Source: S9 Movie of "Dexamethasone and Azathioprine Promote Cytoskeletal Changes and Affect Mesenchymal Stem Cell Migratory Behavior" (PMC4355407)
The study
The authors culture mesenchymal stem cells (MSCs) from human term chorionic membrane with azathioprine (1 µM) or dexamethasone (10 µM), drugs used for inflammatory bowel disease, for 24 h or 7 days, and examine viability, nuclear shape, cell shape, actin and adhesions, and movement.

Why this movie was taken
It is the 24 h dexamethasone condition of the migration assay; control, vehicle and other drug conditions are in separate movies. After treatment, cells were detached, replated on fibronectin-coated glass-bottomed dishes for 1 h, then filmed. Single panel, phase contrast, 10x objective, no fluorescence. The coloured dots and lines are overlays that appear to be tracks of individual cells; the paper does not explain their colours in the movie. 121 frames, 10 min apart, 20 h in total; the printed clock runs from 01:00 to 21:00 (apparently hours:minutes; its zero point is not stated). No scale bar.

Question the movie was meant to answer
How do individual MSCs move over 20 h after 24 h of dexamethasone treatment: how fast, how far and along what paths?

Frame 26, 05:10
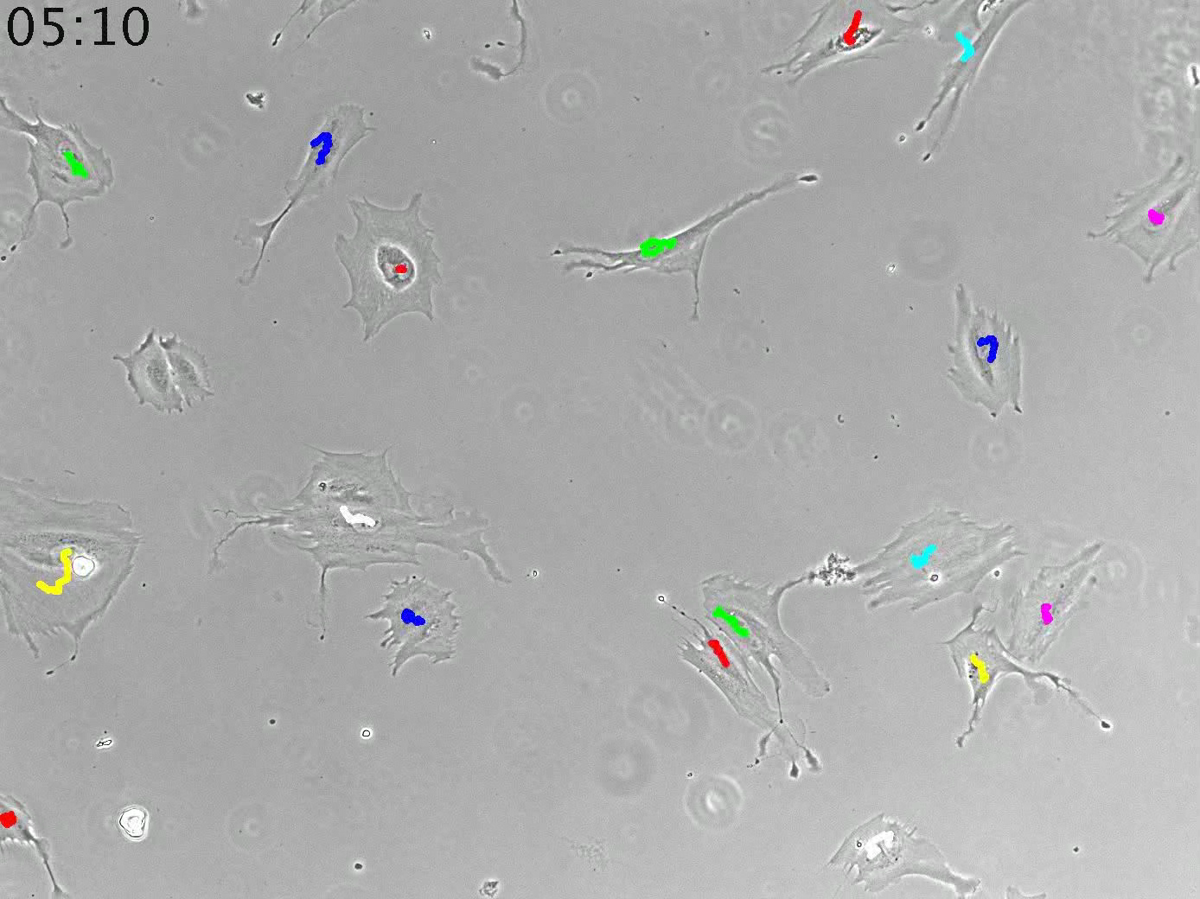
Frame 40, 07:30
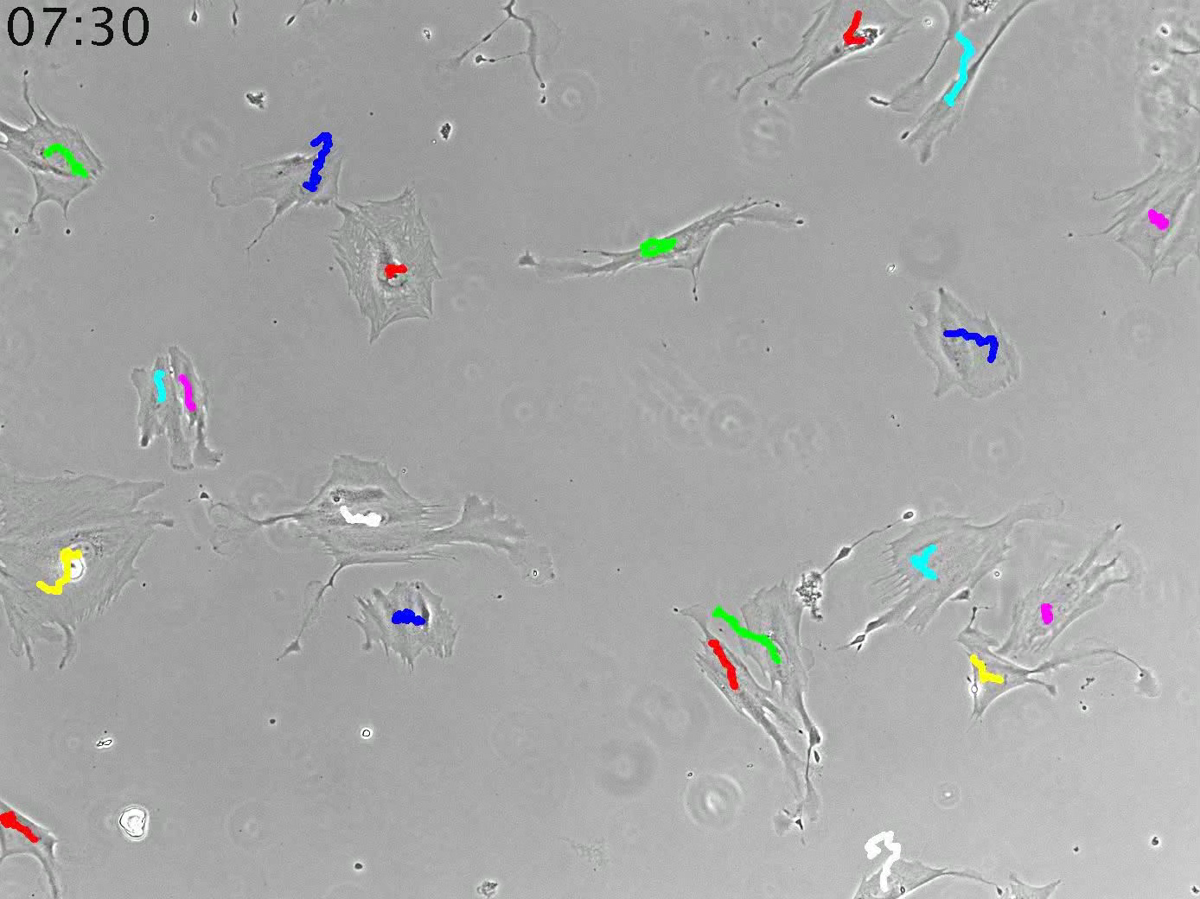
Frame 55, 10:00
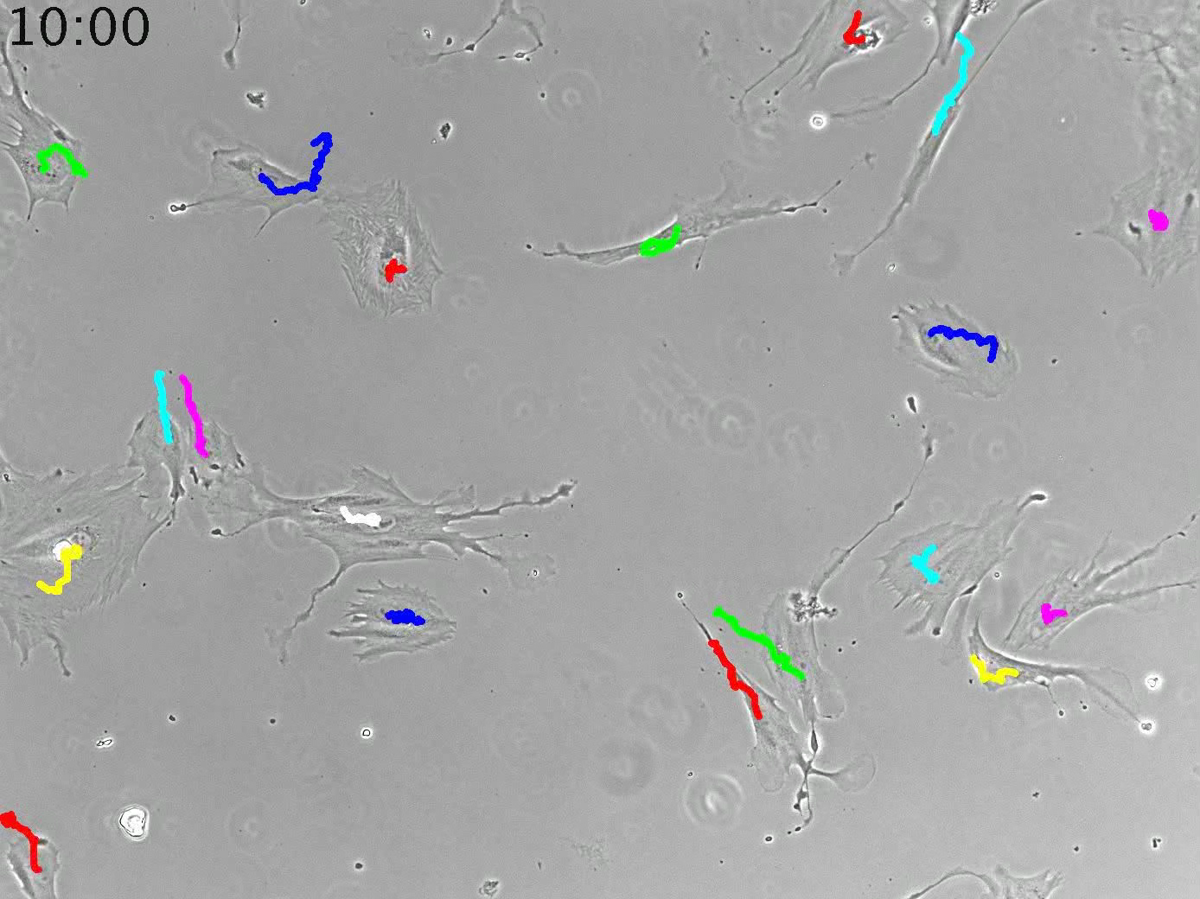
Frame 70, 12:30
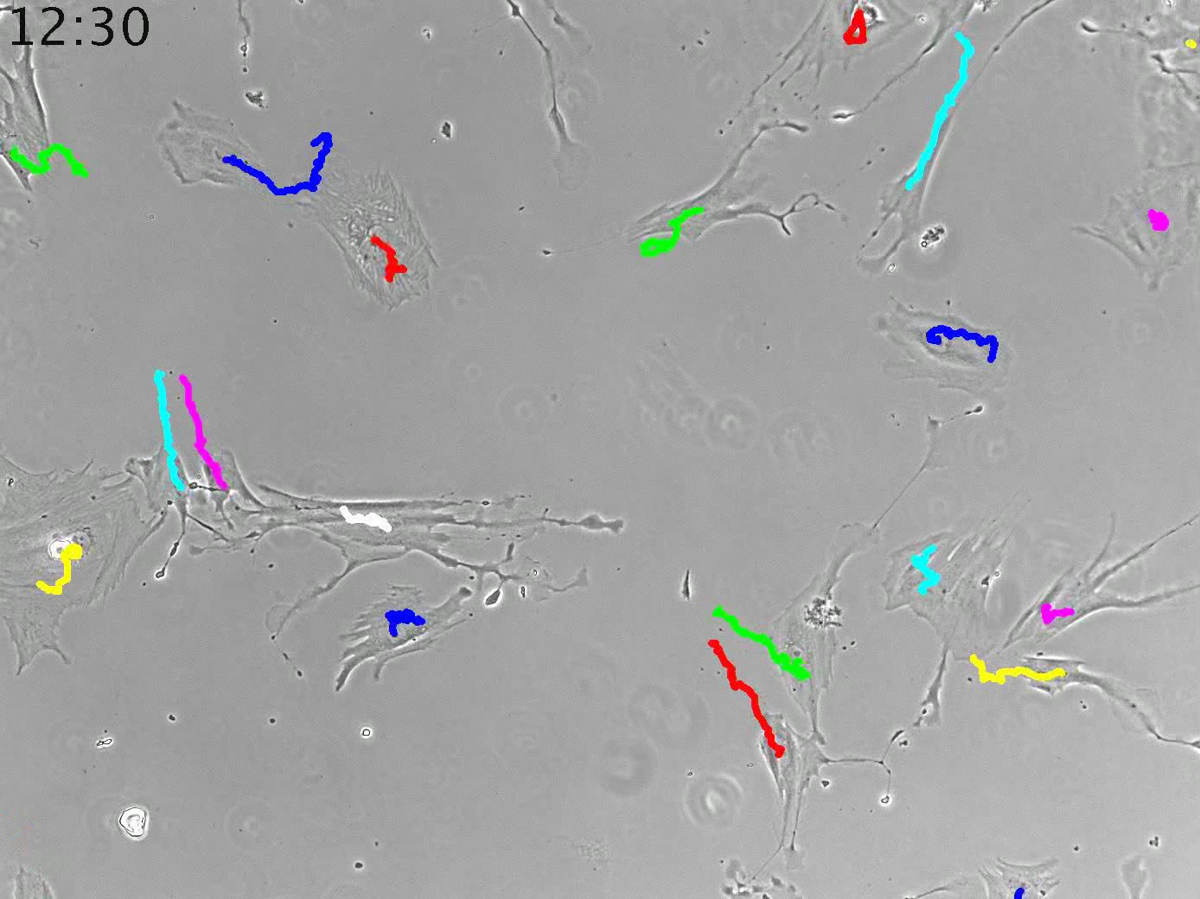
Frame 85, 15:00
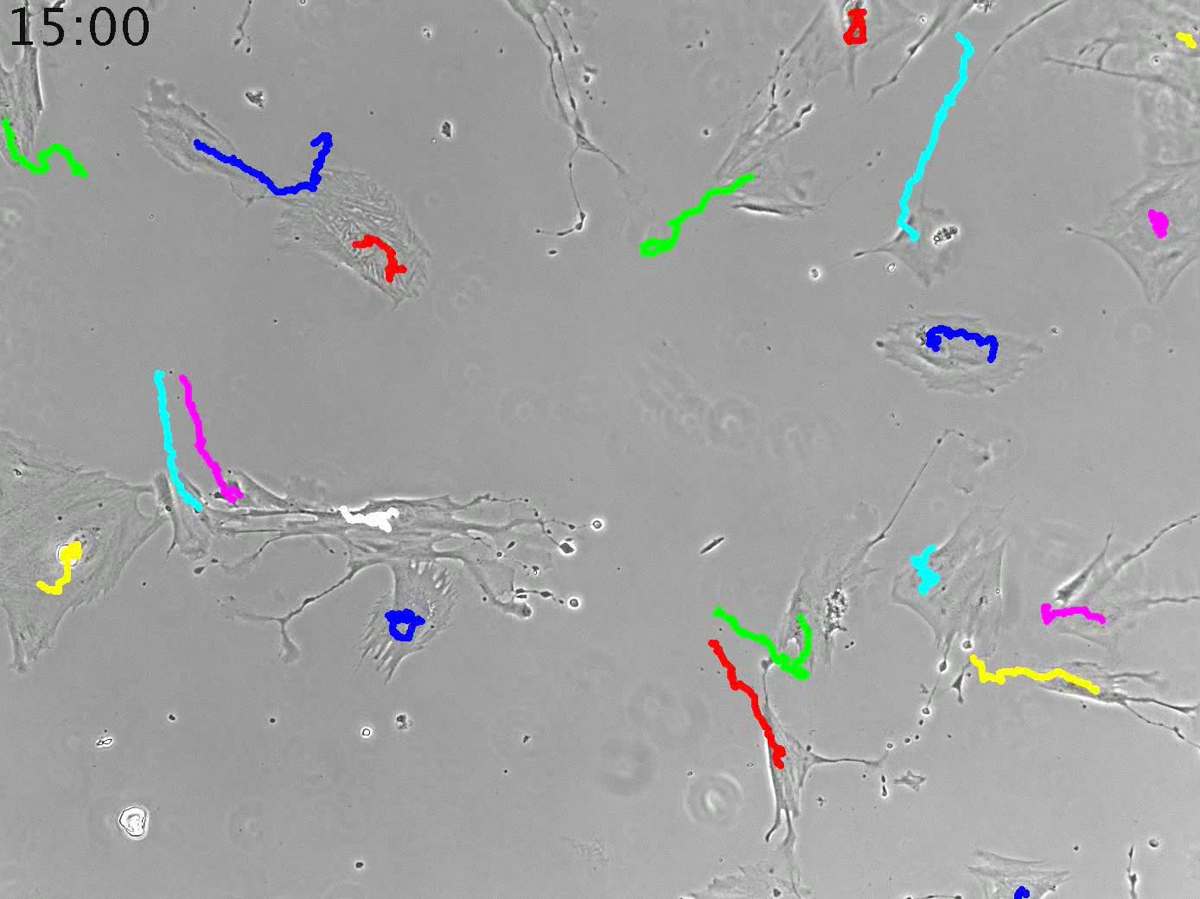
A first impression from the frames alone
Beads at a neighbour's withdrawn process lie where the upper pair cell anchors and later migrates. Seen: the large cell in the group of three extends a bead-tipped process toward the touching pair early on. By about 04:20-05:00 a cluster of bright beads lies there and appears largely separate from the cell. The upper pair cell's long process reaches this area. From about 14:10 that cell reverses its earlier direction and travels toward and along the bead-rich strip until the end. The notes call this only a distant anchor. Inference: retraction remnants, possibly migrasomes or torn adhesions, could supply a preferred foothold or attractive cue left by one cell for another. A chance meeting, or beads shed by the upper cell itself, could look the same.

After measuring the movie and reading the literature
Cell pulls in a settled debris clump
What looked like a bead trail left by one stem cell and followed by another is a single clump, probably debris, that appeared at the first cell's edge within ten minutes and was then pulled towards the second cell's body, ending near that cell's rear.

The first reader saw beads between two stem cells and suggested that one cell had left a trail which another used as a foothold and followed. Whether these cells in general favour such remnants was not tested: there is no randomised comparison, no label and one event. That one event, however, is not what it seemed.

The beads are one compact clump. At frame 8 the place is empty; at frame 9, ten minutes later, the whole clump lies against the tip of the neighbouring cell. Local texture rises from at most 35 to 2,144 in that step. The neighbour has not retracted. Other clumps appear or pass in the field. Settling debris is the simplest source, but the landing falls between frames, so expulsion by the neighbour is not fully excluded.

The upper cell of the pair began to protrude this way at frame 7, before the clump existed, and withdrew. A second protrusion touched the clump by frame 22. In frames 22-42 the clump moved 41 px left and 29 px down, towards the cell, while the cell body moved the other way. By frames 40-46 it lay at the cell's margin. The supposed foothold yielded to the cell.

The later reversal is real. The clump shifted partly with the cell in frames 79-96, then nearly stopped while the cell went on, and ended near the rear, only (-4,+29) px from where it landed. Step correlations are mixed. Inward pulling is therefore well shown, and sustained carriage is not. The cell's own process ran up and right beyond the clump by frames 37-50; moving along it is the simplest account of the reversal, by inference.

Clear remnants of the neighbour are small specks left at frames 41-49. The tracked cell came no closer than 43 px and moved away. This single case gives no support for attraction, and does not disprove it.

Similar pick-up is seen in 2 of 4 other movies opened: the control without drug and 7-day dexamethasone. Two others were only surveyed. Of six contacts inspected, three kept the clump and three did not, so contact is not sufficient. One control example shows that the drug is not required.

The paper does not mention clumps, and Fig 7 plots only speeds and tracks. Inward motion of attached beads (PMC5299216), carriage by crawling cells (PMC6364505) and uptake of dead-cell fragments by stem cells (PMC9537123) are known. Mechanism is untested here. The finding is an ordinary debris pick-up, misread as a trail.

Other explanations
(a) Neighbour's retraction remnants or migrasomes (first reader). For: clump touches the neighbour's tip. Against: full size in one frame without retraction, coarser than true remnants in the same gap, mobile. About 0.03.
(b) Neighbour expelled the clump between frames 8 and 9. For: exact place. Against: its outline and spread look unchanged; free clumps occur in the field. About 0.10.
(c) Beads from the upper cell's own front. Against: its process had not reached the place at frame 9. About 0.02.
(d) The clump attracts or anchors the cell. For: long contact, the cell later moves that way, and the clump is nearly still in frames 96-121, when it could act as a rear attachment. Against: protrusion that way began at frame 7, before the clump existed; it withdrew at frames 12-14; the clump yielded when pulled; the cell body moved away for hours after contact. About 0.10.
(e) The load alters the cell's polarity. Untestable with one cell and no unloaded match. About 0.05.
(d) and (e) concern the reversal and can be true together with a settled clump.

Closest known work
Nearest: PMC5299216 (opened): a bead on a fibroblast's leading edge is carried towards the nucleus with actin flow. Same: inward motion of an attached object. Differs: 1 µm coated beads, measured over short times with actin shown; here a large clump, mechanism untested.
PMC6364505 (opened): crawling Dictyostelium pick up and carry particles by unspecific adhesion. Different cell.
PMC9537123 (opened): human MSC-derived and other stem cells take up dead-cell fragments. Uptake is not shown in our movie.
PMC10349065 (search only): marrow stromal cells clear dead cells.
PMC11473597, PMC9786993 (search only): migrasome reviews; the reader's suggestion, which the pixels do not match.
Left as new: nothing beyond an incidental example in chorionic MSCs.

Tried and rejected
A detector of suddenly appearing textured patches printed nothing on first run. Rerun, it found the frame-9 event but also 54-226 persistent events per movie, evidently including many cell edges, so it cannot count clump arrivals. Clump-cell step correlation was mixed (x -0.38, y +0.71) and does not by itself support carrying. A first track extraction was truncated by its region limits and replaced. Texture along the later path was high (82-106) at positions reached by frames 79-97, where the cell itself already lay, and 2-19 at positions reached from frame 103; only the latter are informative.

